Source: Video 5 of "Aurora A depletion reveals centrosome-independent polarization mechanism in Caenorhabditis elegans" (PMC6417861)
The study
The authors ask how the one-cell C. elegans embryo sets up its anterior-posterior axis. They deplete the Aurora A kinase AIR-1 by RNAi, alter centrosomes and cell shape, film the embryos, and build a physical model.

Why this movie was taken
It is a second example of an air-1(RNAi) embryo squeezed into a triangular PDMS microchamber (sides about 40 µm, depth about 25 µm), used to test whether cell shape affects polarity. Embryos were put in the chamber before symmetry breaking. Left: DIC. Right: merged fluorescence. Red is RFP::NMY-2 (non-muscle myosin, marking the cortical acto-myosin network). Green is both GFP::PAR-2 (posterior polarity protein) and GFP::SAS-7 (marks centrioles/centrosomes). According to the methods, one z-stack was taken every 10 s and fluorescence is shown as a maximum projection. The clock is min:s, from 00:00 to 07:20. No scale bar is visible.

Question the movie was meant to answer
Where along the outline of the triangular embryo does PAR-2 become enriched, if anywhere, in how many places, and how does this relate to the embryo's shape and the centrosomes' position?

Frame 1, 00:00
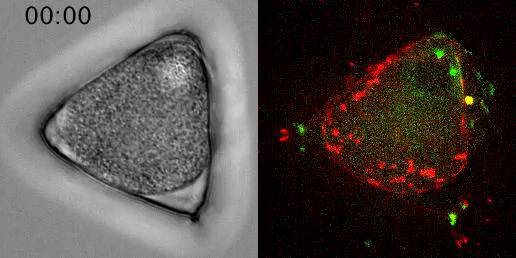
This is a one-cell *C. elegans* embryo whose cortex, a contractile acto-myosin layer beneath the membrane, has to choose a posterior. Normally the sperm-derived centrosomes provide the cue. Aurora A (AIR-1) there lowers nearby cortical contractility, myosin flows away, and PAR-2 loads onto the cleared membrane while the anterior PARs (PAR-3, PAR-6, PKC-3) retreat. PAR-2 can also bind membrane without that flow, helped by microtubules and by membrane curvature (PMC7848089). With AIR-1 depleted, the centrosomal cue should be weakened, and the triangular chamber offers three curved corners, testing whether geometry can direct PAR-2 instead.

The zygote has already begun to polarize. PAR-2 lines the upper right cortex at about twice the cytoplasmic level, and more weakly the top corner, so symmetry breaking here began before the movie did. Two SAS-7 spots, probably the sperm centriole pair already separated, lie beside this cortex and a granule-poor clearing that excludes GFP, probably the paternal pronucleus. NMY-2 forms coarse foci over the left and lower cortex, typical of a contractile network, and still overlaps the PAR-2 line, so clearing there is incomplete. The cell rounds away from the lower right corner, and its NMY-2-lined edge also stops a few micrometres short of the left tip, leaving a granule-free gap. The spots outside the cell are not cortical PAR-2.

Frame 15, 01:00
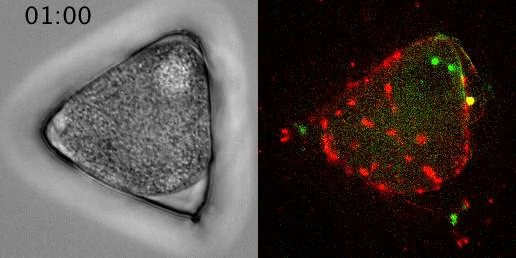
The zygote's cortex is circulating rather than flowing away from the centrosomes. NMY-2 foci along the left side creep away from the centrosome corner, but many along the right and lower right side creep toward it, so they show no net retreat from the centrosomes. The granular cytoplasm beneath drifts the same way round, at about 1–1.5 µm/min along the lower side. Such slow rotation may come from torque made by the acto-myosin cortex, as in the counter-rotating flows of normal zygotes (PMC4269833), though that source is a guess here. From about 00:30, faint foci also appear across the middle of the cell and brighten largely in place, as expected if myosin assembles on the broad cortex facing the lens, although the projection hides their depth.

PAR-2 becomes clearer on the upper right cortex beside the nearer SAS-7 spot, while an NMY-2 line still overlaps it, so PAR-2 is loading before myosin has left. Centrosome proximity and the neighbouring curved corner could both favour it, so this interval cannot separate them. The SAS-7 spots draw closer and then partly apart around 00:40–01:00, perhaps swinging in depth around the pronucleus. No comparable PAR-2 appears at the lower right. The left corner cannot be judged yet, because the imaged cell edge stops short of the tip.

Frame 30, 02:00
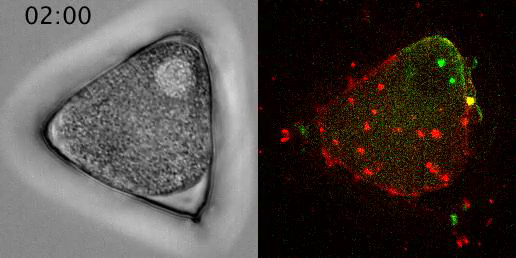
The zygote is consolidating one PAR-2 domain at the corner that holds the paternal pronucleus and centrosomes. PAR-2 now follows the cortex around the top corner as well as the adjacent upper right side; its level at the top rises from about 1.4 to 2.4 times the cytoplasm, while the side is no brighter than at 01:00. Positive feedback in PAR-2 loading probably helps it spread. The lower right still shows no enrichment. The imaged edge still stops short of the left tip, so the absence of PAR-2 there does not test curvature, and at the top corner centrosome and curvature coincide.

NMY-2 beside the upper right cortex fades late, between about 01:40 and 02:00, well after PAR-2 arrived, so myosin clearing follows PAR-2 rather than leading it. Elsewhere the slow circulation continues in both cytoplasm and foci: the left side moves away from the centrosome corner, the lower side toward the lower right. Some foci meanwhile assemble and dissolve in place; one appears mid-cell around 01:20 and brightens. This is still not a sweep away from the centrosomes. The SAS-7 pair turns to lie more along the right side, and the pronucleus becomes more sharply outlined, perhaps as it grows.

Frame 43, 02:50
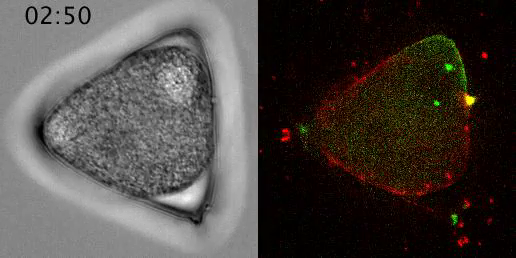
The centrosomes are separating around the paternal pronucleus while the zygote keeps a clear PAR-2 domain at the top. One SAS-7 spot stays by the top corner. From about 02:20 the other leaves the right cortex and moves along the pronucleus toward the cell interior, probably carried by dynein and microtubules on the nuclear envelope. PAR-2 remains around the top corner and upper right side, so it does not need both centrosomes beside the cortex. One is still near, however, so centrosome and corner effects remain inseparable. The lower right corner stays without PAR-2. At the left tip there is so far only a bright spot that has kept the same place since the start, outside the NMY-2 edge, so it is probably extracellular.

Most mid-cell NMY-2 foci vanish between 02:00 and 02:10, as the DIC focus also shifts; they may have left the imaged depth, so this is not evidence of disassembly or flow. After the same shift, granular cytoplasm fills the left corner and the NMY-2 line across it thins, which may only reflect a deeper plane where the cell fits further into the tip. Elsewhere around the outline, NMY-2 persists outside the PAR-2 domain, though foci near the lower right fade more gradually. A vague dark patch left of the cell centre may be the maternal pronucleus out of focus.

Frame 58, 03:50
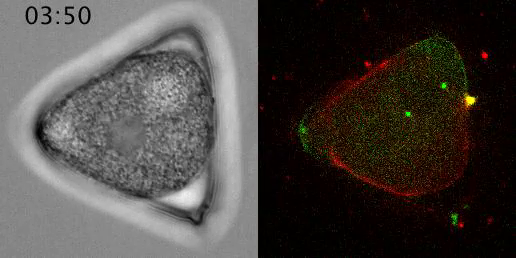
The zygote now shows a second PAR-2 domain, at the left corner, opposite the centrosomes. From 03:30 PAR-2 lines the tip as a crescent, extending well beyond the stationary extracellular spot there, and NMY-2 is sparse along the same stretch. The imaging depth shifted around then, and earlier planes did not show the cell filling this tip, so the domain may have formed before it could be seen. In other studies, AIR-1-depleted embryos of normal shape often form PAR-2 domains at both poles, and those in triangular wells favour the most curved corner (PMC7848089), which suggests that curvature helps here too, though a cue left by the meiotic spindle remains possible. The rounded lower right cortex stays without PAR-2.

The paternal pronucleus and both SAS-7 spots move inward, yet PAR-2 persists at the top corner, so keeping it there probably does not need close centrosomes. The top domain is dimmer than at 02:50, which the changed imaging depth could explain. A smooth, round zone comes into focus mid-cell at 03:30, probably the maternal pronucleus, and shifts toward the paternal one. NMY-2 lines the sides between the corners.

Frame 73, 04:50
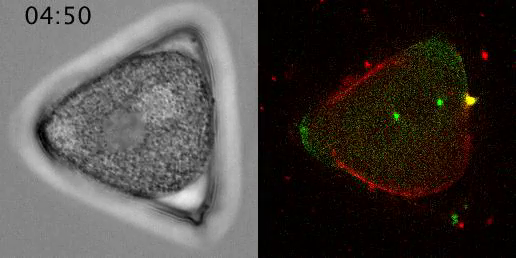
The zygote is now stably bipolar, and its second PAR-2 domain is extending. The left-corner crescent holds a nearly steady level at the tip and creeps farther along the lower left side, where NMY-2 stays sparse and the adjoining end of its band draws back. PAR-2 is probably recruiting more PAR-2 while local anterior PARs and contractility decline, since no NMY-2 sweep is visible. The top domain persists, NMY-2 lines the sides between the two domains, and the rounded lower right cortex still lacks PAR-2. This fits a bias toward tighter curvature but does not prove it.

The paternal pronucleus moves steadily away from the top corner, still flanked by both SAS-7 spots, whose axis turns as the outer one moves inward. PAR-2 outlasts this retreat, so upkeep probably no longer depends on centrosome proximity. The mid-cell smooth zone becomes larger beside the inner centrosome, strengthening its identity as the maternal pronucleus. From about 04:00–04:20 it abuts the paternal one, so the pronuclei have probably met, drawn together by dynein and centrosomal microtubules, unless one lies above the other.

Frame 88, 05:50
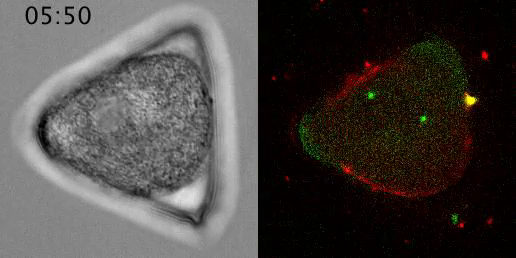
The zygote's joined pronuclei now turn with their centrosomes and shift toward the upper left side, while both PAR-2 domains persist. The maternal pronucleus abuts the granule-poor zone of the paternal one. The SAS-7 pair turns mainly between 05:20 and 05:40 and looks farther apart, about 12 µm by the end. One centrosome ends by the maternal pronucleus near the upper left cortex, the other on the paternal side. Cytoplasm along the right side has begun to drift in the same rotational sense, away from the top corner, so the complex may be turning together with the surrounding cytoplasm. Dynein pulling on microtubules could drive this, though the projection hides tilt. The maternal outline softens around 05:40 but its smooth interior is still distinct at 05:50, so its envelope is probably intact; no spindle is visible.

The left-corner PAR-2 domain keeps spreading along the lower left side as the end of the NMY-2 band retreats ahead of it, probably by mutual exclusion between PAR-2 and the anterior PARs. The top domain holds with both centrosomes inside the cell, strengthening the case for self-sustained upkeep. NMY-2 on the upper left becomes broader and patchier, and the rounded lower right cortex remains PAR-2-free.

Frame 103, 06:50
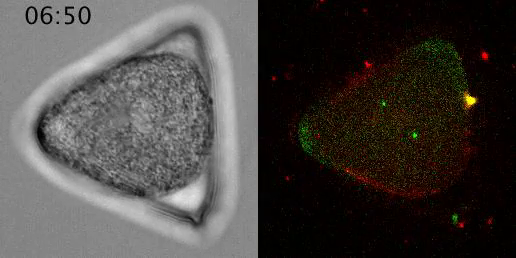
The joined pronuclei and their centrosomes keep turning and settle back toward the cell middle, while the zygote keeps both PAR-2 domains. Cytoplasm along the right side, and NMY-2 foci on the neighbouring cortex, drift in the same rotational sense at roughly 1 µm/min until about 06:40, so the turn probably involves the whole cell interior rather than the nuclei alone. The maternal pronucleus stays smooth and distinct until about 06:20. By 06:40–06:50 it has shrunk and become a diffuse zone beside the paternal side. This may be envelope breakdown at mitotic entry, though focus could contribute, and no spindle is visible.

The SAS-7 spots draw gradually closer as their axis steepens. AIR-1-depleted centrosomes recruit little pericentriolar material and nucleate microtubules poorly (PMC7848089), so they may be unable to hold each other apart, but tilt in depth would also shorten the projected distance.

PAR-2 holds at the left and top corners without clear further spread, and the rounded lower right cortex stays free of it. Cortical NMY-2 dims by about a third on both the upper left and lower sides while cytoplasmic NMY-2 stays level, so bleaching is an unlikely cause. Contractility probably falls as the cell cycle advances.

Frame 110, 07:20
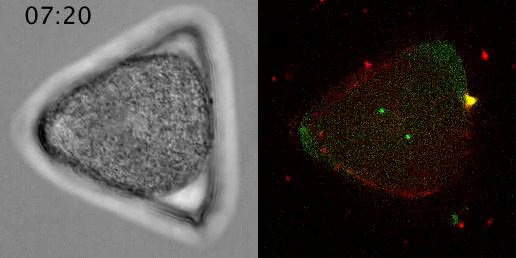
The zygote ends the movie bipolar, with PAR-2 domains at the left and top corners, while its centrosomes continue to converge around the pronuclear remnants. The SAS-7 spots approach steadily, to about 8 µm, with little further turn in the plane. This could reflect weak AIR-1-depleted microtubule arrays failing to hold the poles apart, though tilt could contribute. The mid-cell smooth zone shrinks to a small patch and almost disappears by 07:20, making envelope breakdown more likely; no spindle is discernible.

PAR-2 at the top holds about the same level as a minute earlier, and the left domain reaches along the lower left side, slightly overlapping the fading end of the NMY-2 band. A few NMY-2 foci lie just inside the left crescent, so myosin exclusion there may be incomplete.

The lower right cortex never gains PAR-2. The left domain, far from the centrosomes, supports a role for curvature, but the top domain was already beside them when the movie began. The cell also rounds off at the top, so curvature alone may not explain which corners win.

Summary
The zygote polarizes when PAR-2 loads onto part of its cortex and, through positive feedback and mutual exclusion with the anterior PARs, holds that territory. Normally, centrosomal AIR-1 triggers cortical flow that picks one site. In this AIR-1-depleted cell, PAR-2 already lined the upper right cortex beside the centrosomes at 00:00, about twice as bright as the cytoplasm, and covered the top corner by 02:00, so this domain began before filming. NMY-2 foci did not flow away from it. Over the first two minutes, foci and cytoplasm instead circulated slowly around the cell, roughly 1 µm/min. A second domain became evident at the left corner from 03:30, when the imaged depth also changed, and then spread along the lower left side. NMY-2 stayed mainly on the sides between the domains. From about 02:20 the centrosomes separated around the paternal pronucleus, then moved inward with it; the pronuclei came together around 04:00–04:20 and later turned as a pair, with cytoplasm on the right side moving in the same sense. Both domains lasted while the centrosomes stayed inside, so their upkeep probably does not need nearby centrosomes. By 07:20 cortical NMY-2 had dimmed, the pronuclear outlines had nearly gone, the SAS-7 spots were converging, and the cell remained bipolar.

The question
PAR-2 becomes enriched in two places, the top and left corners, and not at the lower right. The movie answers where and how many clearly (03:50, 05:50, 07:20), but why only partly. The left domain forms at a narrow tip far from both centrosomes, which supports curvature as a positional bias; other work reports that AIR-1-depleted zygotes in such wells favour the most curved corner (PMC7848089). The top domain already lies beside the centrosomes at 00:00, so there curvature and a residual centrosomal cue cannot be separated, though it persists after they leave. The lower right cortex rounds away from its chamber corner, so its lack of PAR-2 fits a curvature effect, but the top also looks rounded in later DIC frames. In the companion air-1(RNAi) triangular embryo (Video 4), a single domain forms at a rounded corner away from the centrosomes, so proximity is not required, but neither is the sharpest chamber corner always chosen. One embryo cannot establish the rule.

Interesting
1. The domains appear in sequence: the top is present from the start, the left evident only from 03:30. A residual centrosomal cue may speed loading at one corner. However, before about 02:10 the imaged cell edge stopped short of the left tip, and the focus shifted again near 03:30, so an older left domain could have been missed. Confidence is low to moderate in the order, low in the cause. Fixed-depth imaging through the whole cell, with centrosomes ablated or starting at different corners, would test this.

2. The cell interior rotates. From 00:00 to 02:00 foci and cytoplasm move around the outline together, with no net retreat of foci from the centrosomes. From about 05:10 to 06:40 cytoplasm on the right side moves in the opposite sense, along with the turning SAS-7 pair. Cortical torque, known in normal zygotes (PMC4269833), may drive the first, and forces on the centrosomes the second. Confidence is moderate in the motion, low in the cause. Volumetric flow tracking with acute myosin or microtubule inhibition would test it.

3. The SAS-7 spots converge: their projected separation falls by roughly a third, from about 12 to 8 µm, between 05:50 and 07:20. Weak AIR-1-depleted microtubule arrays may fail to hold the poles apart. Confidence is high in the projected shortening, moderate in real convergence. Three-dimensional tracking with labelled tubulin, compared with control embryos in the same chambers, would exclude tilt and confinement.

4. PAR-2 and NMY-2 overlap: along the upper right side early on, PAR-2 is present before NMY-2 fades around 02:00, and a few foci lie just inside the left crescent at 07:20. PAR-2 may load without full myosin clearance. Confidence is low to moderate, because projection can superimpose different depths. Single-plane cortical imaging with labelled PAR-6, and acute myosin inhibition, would test it.

